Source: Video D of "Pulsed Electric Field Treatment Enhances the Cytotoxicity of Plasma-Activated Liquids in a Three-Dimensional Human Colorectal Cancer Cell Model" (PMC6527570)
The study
The authors grow spheroids of human colorectal cancer cells (HCT 116 expressing GFP) as a small-tumour model. They treat them with plasma-activated PBS (PBS exposed for 120 s to a cold helium plasma jet), with electric pulses that permeabilise cells (eight 100 µs pulses, 1 Hz, 600 V/cm), or with both, and compare them with PBS controls.

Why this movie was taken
It is one of four live follow-up movies (A to D). The file carries no treatment label; from the order of the groups in the paper it is probably the spheroid pulsed in plasma-activated PBS (combined treatment), but this is inferred. In the protocol, spheroids stay 4 h in the treatment liquid, then go into fresh culture medium and are imaged in an IncuCyte (10x objective). Grey is bright field; green is GFP, used by the authors as a sign of viable cells. Single panel, 166 frames, printed clock 1 to 166 hours (about one frame per hour); what time zero refers to is not stated. Scale bar 200 µm.

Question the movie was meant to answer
Do the size, shape and GFP signal of the spheroid change over the week after treatment, and if so when and where?

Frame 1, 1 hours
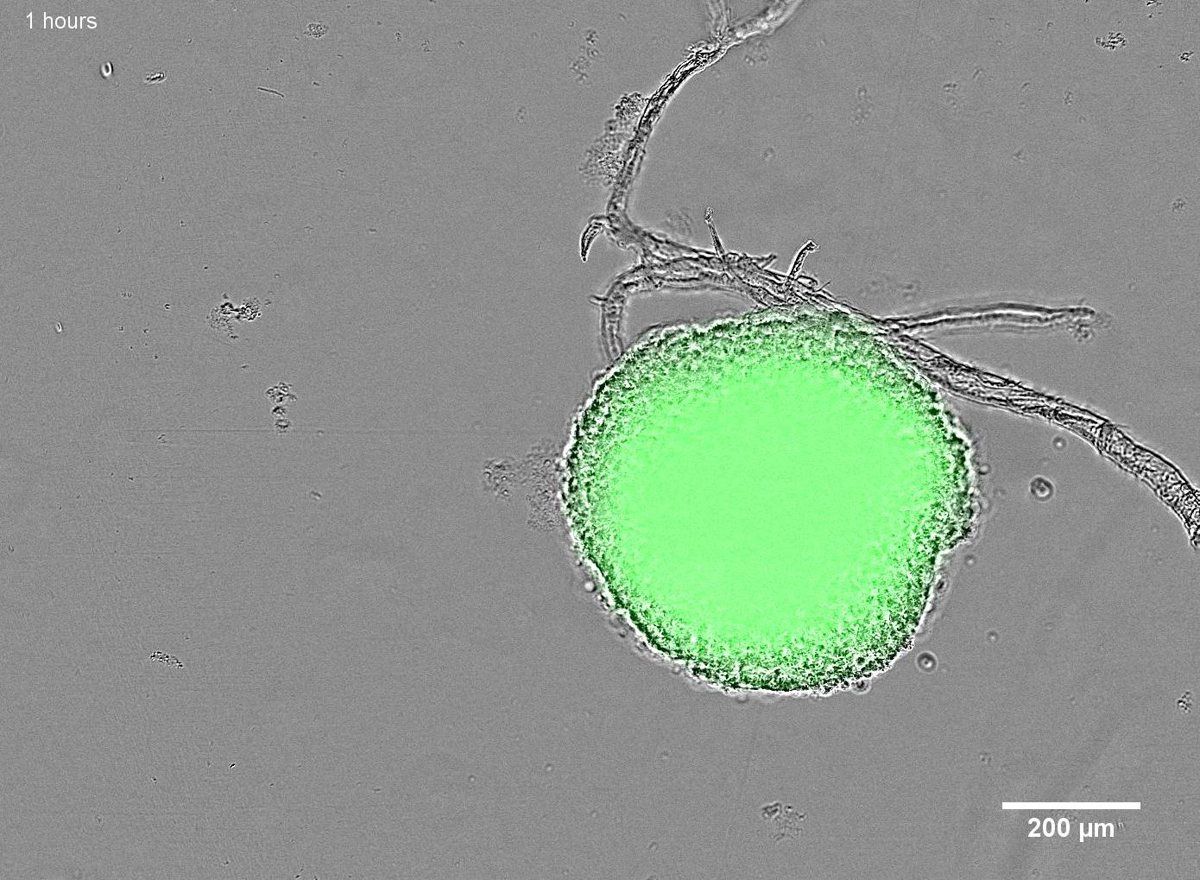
The HCT 116 cells here form a compact ball, held together by E-cadherin junctions and self-made matrix, about 0.6 mm across. In spheroids this large, oxygen and nutrients usually fail to reach the middle, so dividing cells sit in the outer layers around quiescent cells and often a necrotic core. GFP is made and retained by cells with intact membranes, so its loss can report leakage or death, though with a lag because the protein is stable.

The experiment probes that layering. Reactive species in plasma-activated PBS, mainly long-lived ones such as peroxide and nitrite, must diffuse in from the surface and are consumed on the way, whereas electric pulses can permeabilise membranes deeper down and might let more oxidant into cells. This is probably the combined treatment.

At 1 h the spheroid is still cohesive, with a nearly round, continuous edge and only a few rounded cells or bits of debris beside it. GFP is strong across the interior and weaker and granular in the rim. The thinner edge could explain that, but early damage to outer cells could too; the saturated centre would hide a dead core. The strands against it are probably stray fibres, not cell outgrowths.

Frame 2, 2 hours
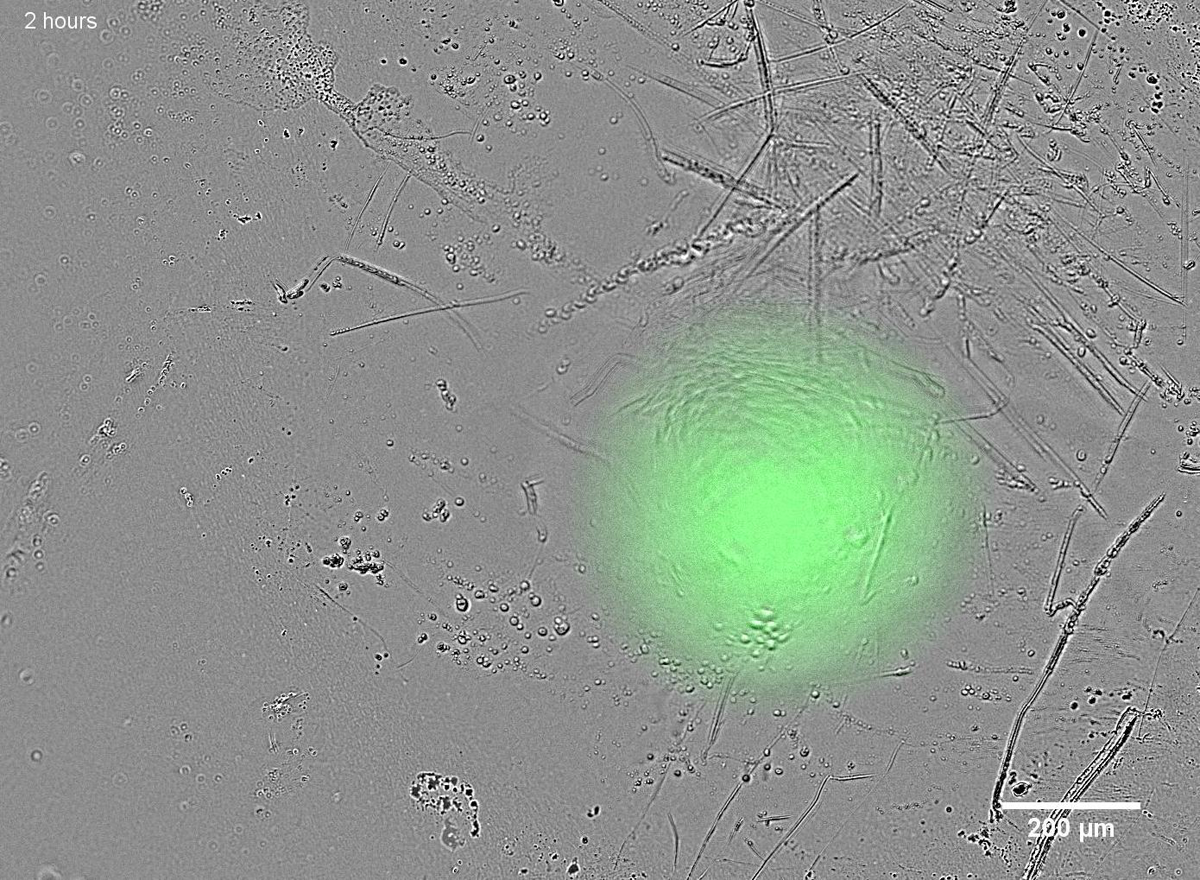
The spheroid has probably changed little in this hour. Its GFP still forms a single, centred glow of roughly the earlier diameter, so many cells inside still hold the protein. Wholesale membrane rupture would have let GFP dilute into the surrounding liquid.

This frame is focused on another surface, probably the well bottom, which blurs the spheroid. The softened edge, dimmer periphery and smaller bright centre therefore cannot be read as rim death, shrinkage or loss of cell-cell adhesion. Oxidant injury to the outer cells may already be under way, since lipid peroxidation and failing ion balance can precede GFP loss by hours, but nothing here tests that.

The straight rods, arcs and scattered droplets are probably scratches and deposits on that surface rather than migrating cells. The small cluster of round bodies near the spheroid's margin could be shed cells, but it shows no distinct GFP of its own, so droplets are just as plausible.

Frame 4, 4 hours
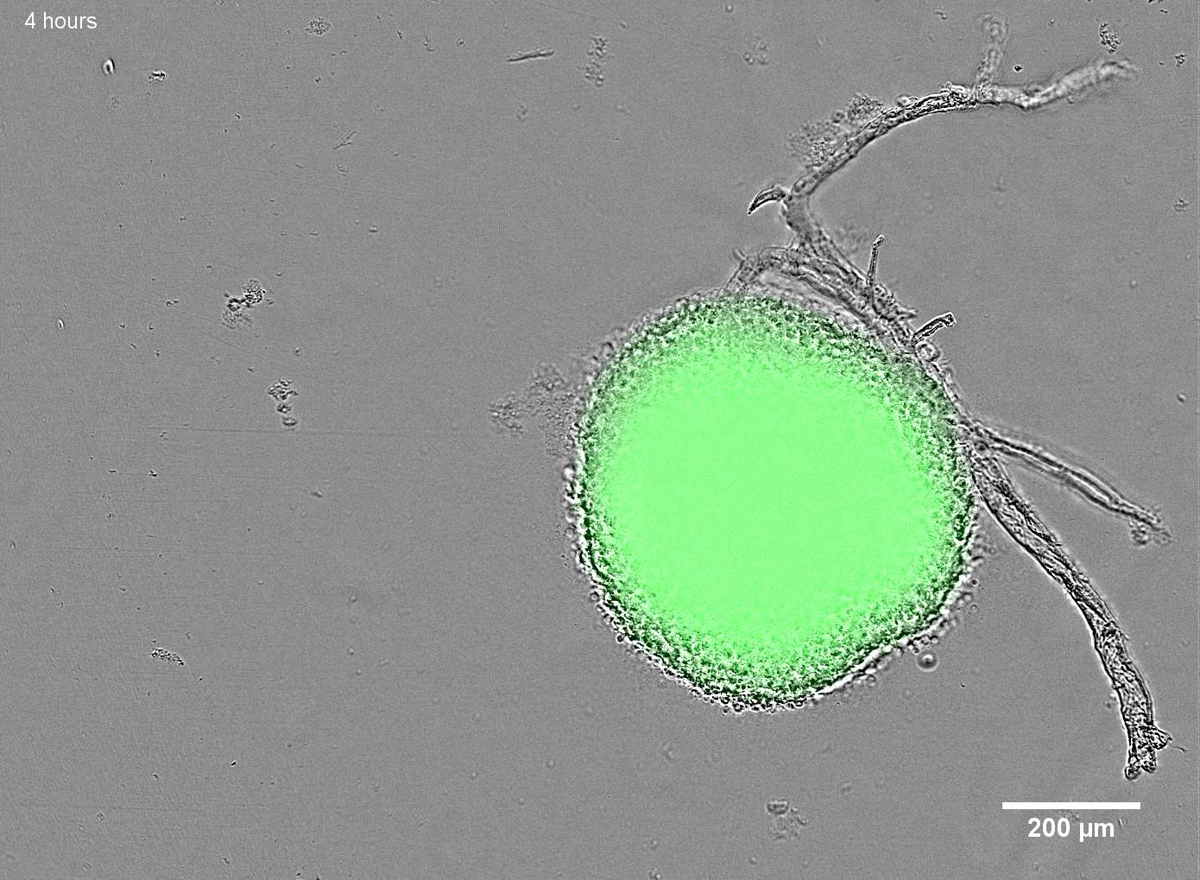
The spheroid has stayed a cohesive ball of largely GFP-retaining cells, still about 0.6 mm across with a nearly continuous edge. Cell-cell adhesion therefore holds so far, and there is no sign of the mass leakage expected if most membranes had stayed open. With the spheroid back in focus, its bright interior and granular rim return, supporting the earlier view that the soft, dim periphery at 2 h (and still at 3 h) came from focus rather than from dying cells.

The outermost cells show as small rounded bumps along the surface, with one round body just outside it and a faint granular clump alongside. Oxidants reach these cells first, so this could be early rounding and detachment, but untreated HCT 116 spheroids also carry loosely attached cells. GFP is weaker in the rim, partly because less tissue lies in the light path there. If surface cells are already injured, ATP loss or caspase activation could be under way without showing here, and saturation still hides the core.

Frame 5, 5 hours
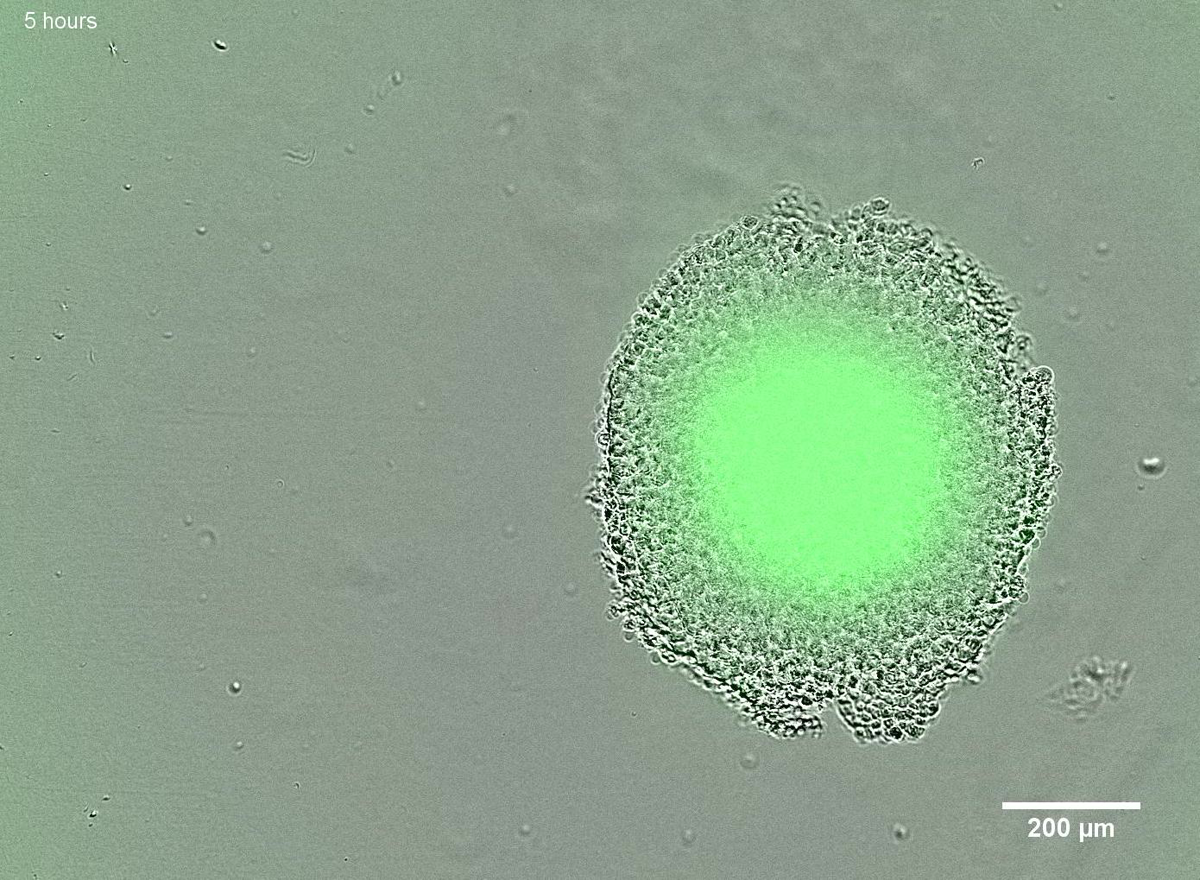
The spheroid's outer shell comes apart just as the liquid around it changes: rim cells stand out as separate, rounded bodies, clefts split the surface into lobes at opposite ends, and the mass widens to roughly 0.65 by 0.8 mm. Proliferation cannot do this in an hour, so loosened junctions, swelling or flattening are likelier. Rim cells also carry clear, thin-walled balloons about 15-20 µm across that were not visible at 4 h. In oncosis, sodium influx and swelling lead to such blebbing and then rupture (PMC3513597), so surface cells are probably taking this route.

Saturated GFP retreats from about 0.43 to 0.33 mm across. A dim shell around a bright core fits outer membranes failing first, although spreading also thins the shell.

The liquid begins to fluoresce now, and does so equally in the three companion wells, even around spheroids that stay bright; fresh culture medium explains this better than released GFP. The frames from 1 to 4 h therefore probably show the spheroid still in treatment liquid, with its damage not yet visible. A companion spheroid that behaves like a control widens only slightly at this step and keeps its smooth, bright margin, so handling or medium alone should not cause the break-up.

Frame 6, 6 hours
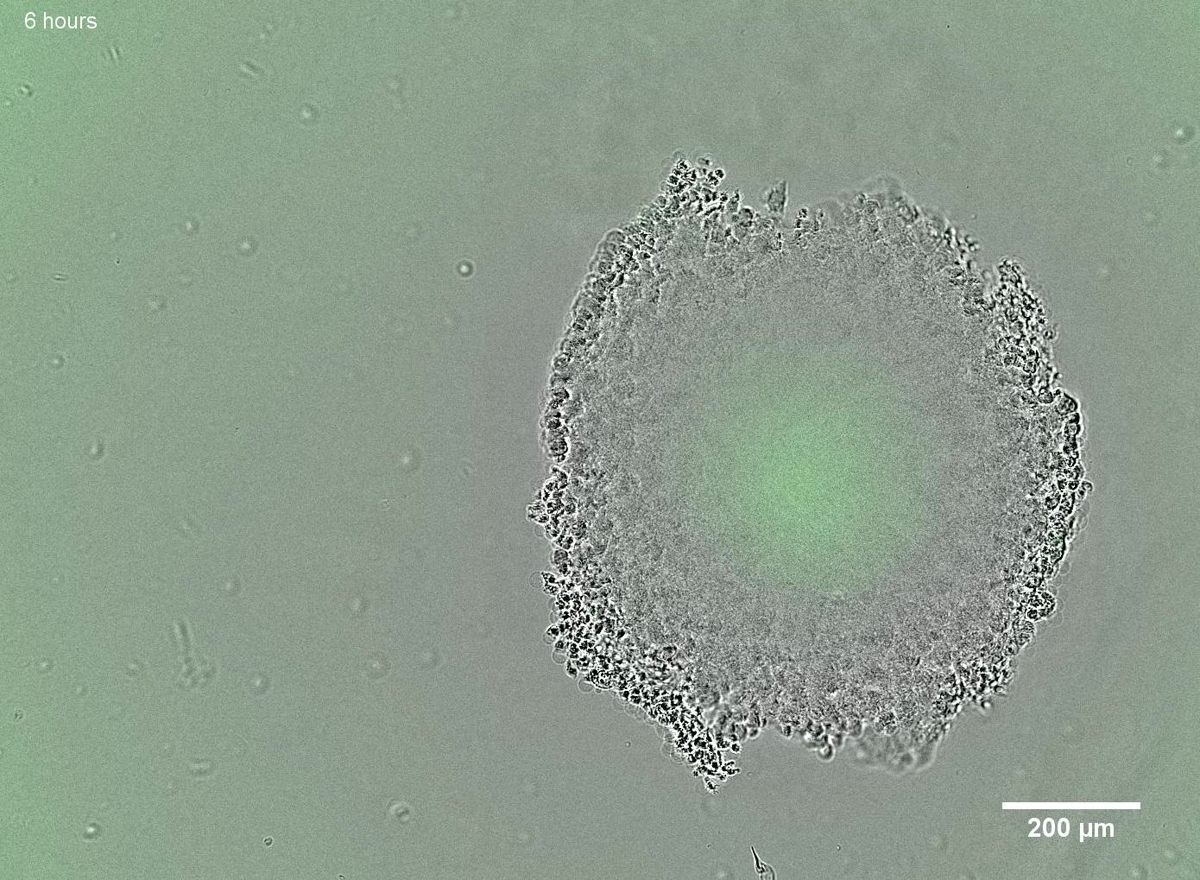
The spheroid's core is now losing GFP as well: the saturated centre of an hour ago has collapsed to a faint glow in the same central position, less than half the display's ceiling. Such a fall far outpaces normal GFP turnover, so membranes probably became leaky through most of the ball; oxidative quenching could add to it. Lower exposure should have dimmed the surroundings, which stayed as bright or brighter, and companion spheroids imaged in the same hour keep saturated centres even out of focus. A display or medium effect is therefore unlikely.

The mass has also spread to about 0.8 by 0.9 mm. Its rim is breaking into ragged clumps of dark, granular cells, and the clear balloons on these cells have grown to about 25-30 µm, wider than a typical HCT 116 cell. Membrane blisters that keep filling point to osmotic swelling of failing cells. Together with weakened adhesion, this would flatten and loosen the ball. The interior has lost visible cell outlines, partly perhaps through focus.

Loss from rim to core fits inward-spreading injury, but the residual central glow may mark surviving cells, trapped GFP or simply the thickest tissue.

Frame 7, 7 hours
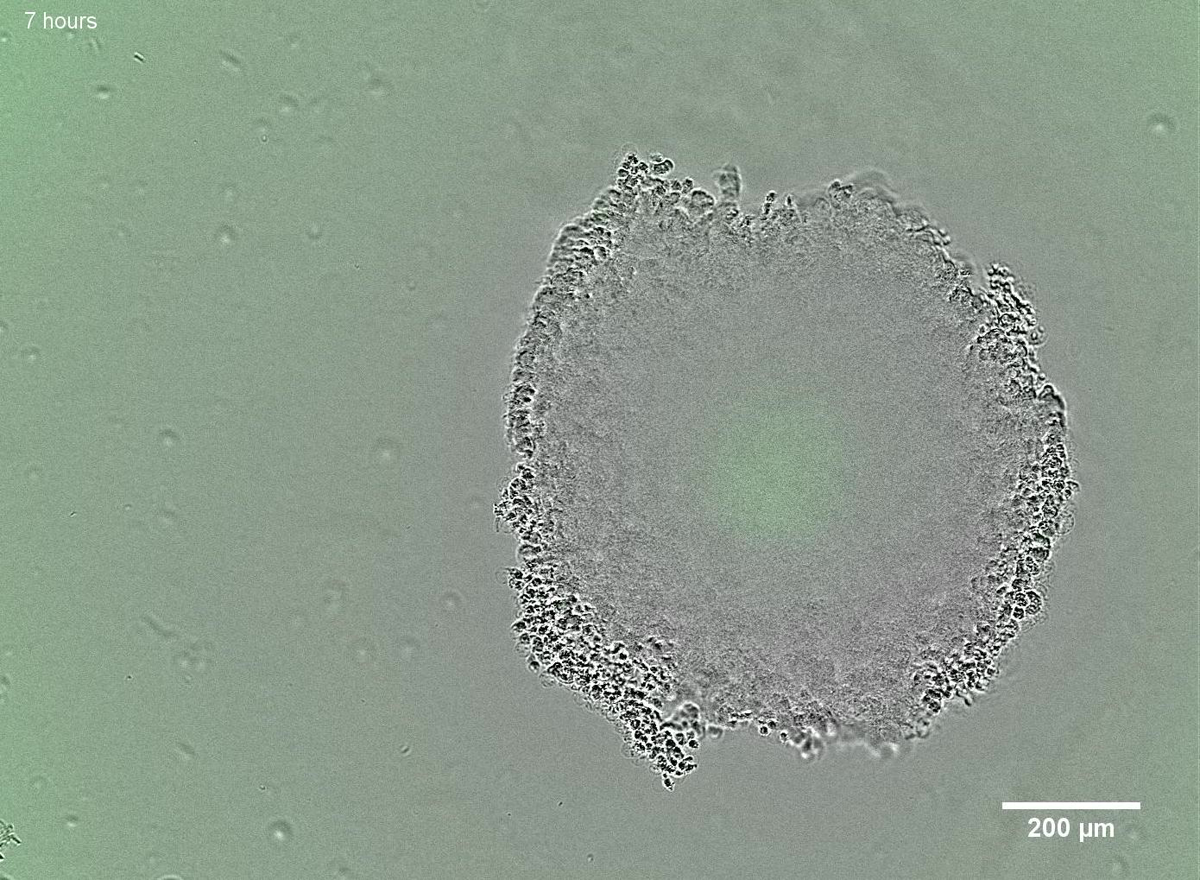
The core is still losing GFP: the central glow drops by about half in this hour and its width at half height narrows from about 0.25 to 0.2 mm, while the surroundings stay about as bright. The core thus dims throughout as well as shrinking at its edge. Free GFP should diffuse out of a ball this size in well under an hour, so an hour-by-hour loss suggests membranes open progressively, deeper cells last. Pores from the pulses themselves usually reseal within minutes; secondary necrosis driven by oxidative damage and ATP loss is the likelier cause. Oxidative quenching or flattening of the core could add to the fading.

The spreading has nearly stopped, with only slight further widening. Some membrane balloons on the rim now reach about 35 µm, so surface cells still seem to be swelling after their GFP has gone. The rim clumps keep their shapes and places, so the granular, rounded cells there still cling together, by residual adhesion or matrix, rather than dispersing. Inner cells remain indistinct, perhaps swollen or out of focus, and the dim glow cannot show whether any survive.

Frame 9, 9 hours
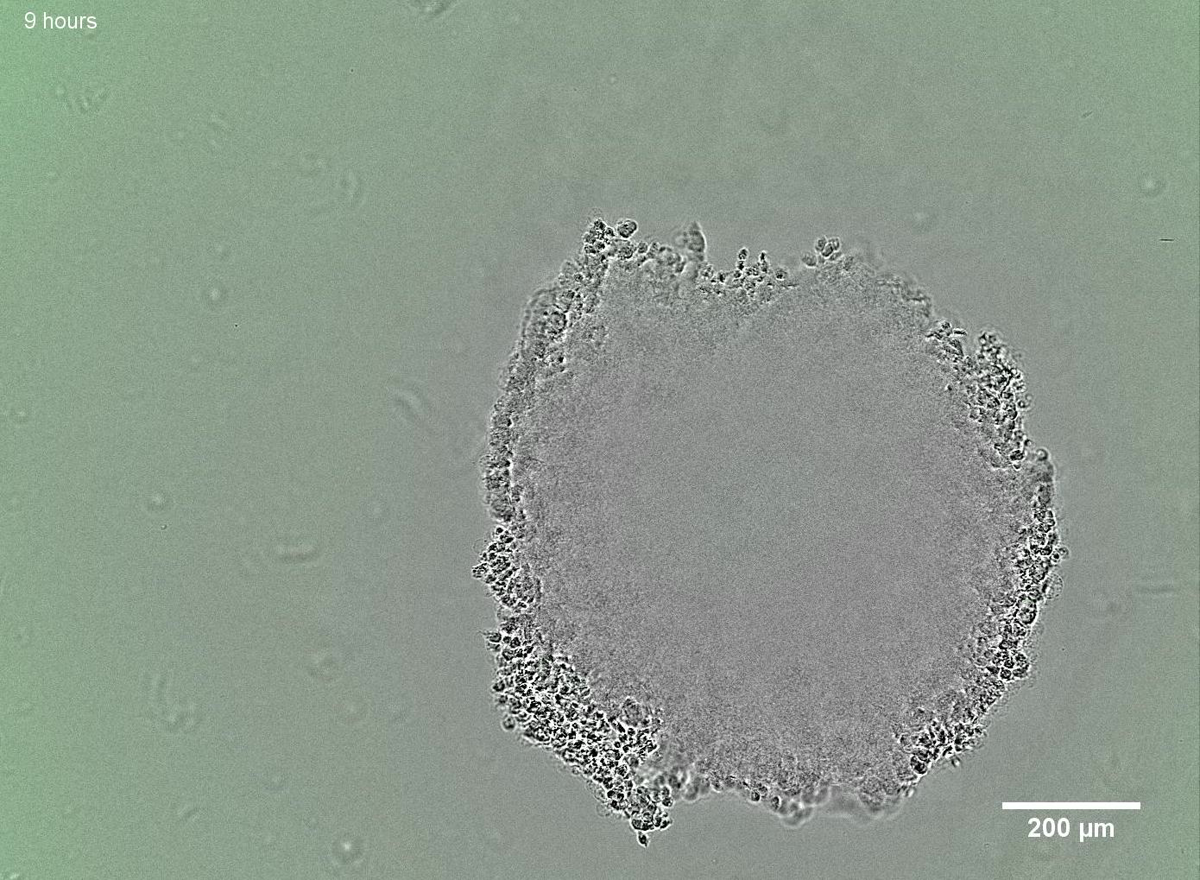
The core has now lost essentially all its detectable GFP: the remaining central glow fell to near background by 8 h and has not returned at 9 h. The loss that reached the core last therefore finished about three to four hours after the outer shell dimmed. Progressive membrane failure in the deepest cells probably explains this, as released GFP would be diluted in the well. Oxidative quenching is less likely to account for so complete a loss, but is not excluded. The surrounding signal persists and could mask weak emission, so a few dim survivors remain possible.

The spheroid has stopped spreading, at about 0.85 by 0.9 mm. Its clumps of rounded, granular cells keep the same arrangement while the whole mass shifts together, which suggests the sample was displaced rather than that cells migrated. Residual junctions, matrix or entangled debris must still hold it together, so cohesion here is not evidence of life. I see no outgrowth or renewed compaction.

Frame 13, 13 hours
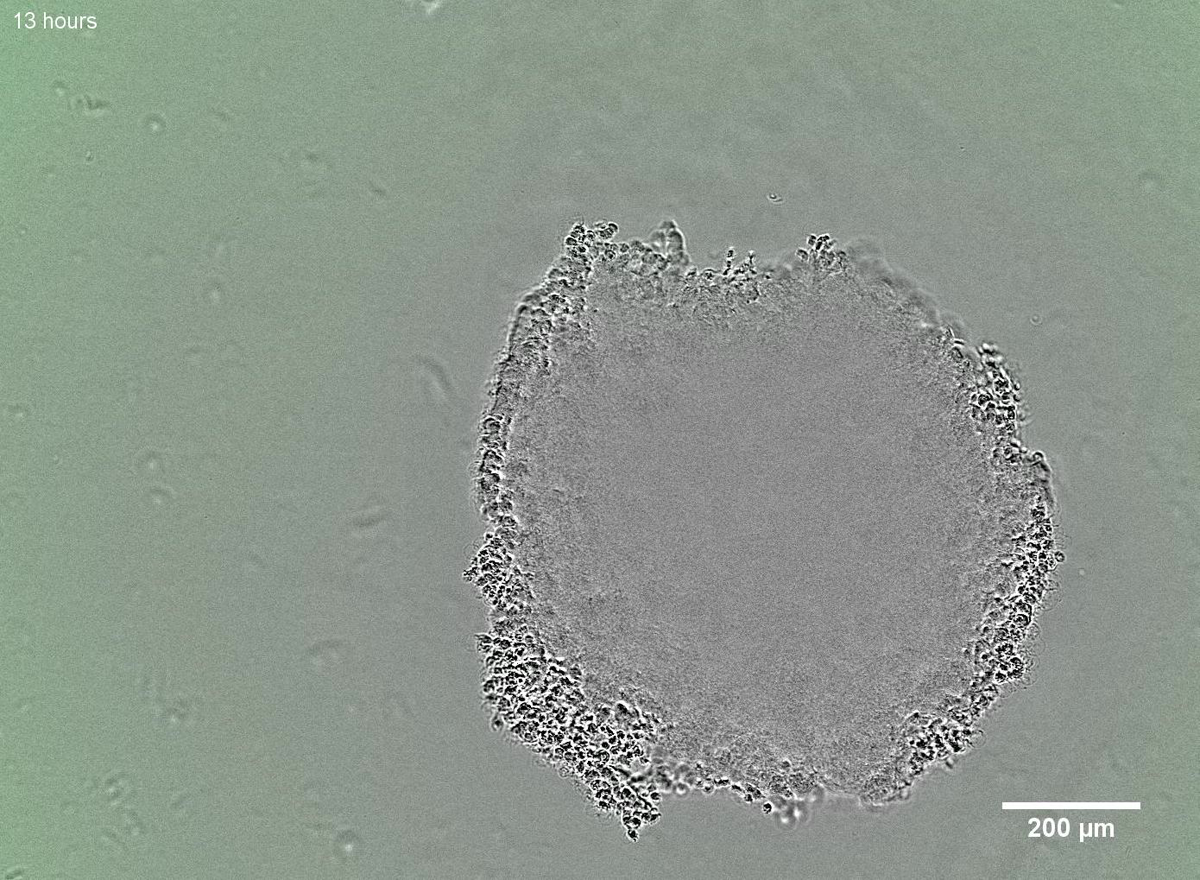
The spheroid has reached a plateau of apparently complete GFP loss. The last trace of central glow, still just detectable at 10 to 11 h, is gone by 12 h, and no cell or patch regains signal by 13 h. Surviving cells that had resealed should still hold stable GFP, so few bright survivors can remain, though dim ones could be missed. The surrounding glow is faintest near the spheroid and stays stronger far from it, opposite to what GFP leaking from the ball would give; companion wells with bright spheroids show the same glow, so medium and illumination are its likelier source.

The mass keeps its size, about 0.85 by 0.9 mm, and its rim clumps of dark, granular cells keep their arrangement apart from a small shared drift and focus changes. Living HCT 116 cells can do better: the control-like companion spheroid, slightly loosened after the medium change, pulls back from about 0.68 to 0.61 mm between 8 and 13 h. The stillness here therefore suggests lost ATP-dependent contractility and motility. The remnant is probably held passively by matrix, residual junctions and debris. A small quiescent population could still lie hidden, and only later regrowth would reveal it.

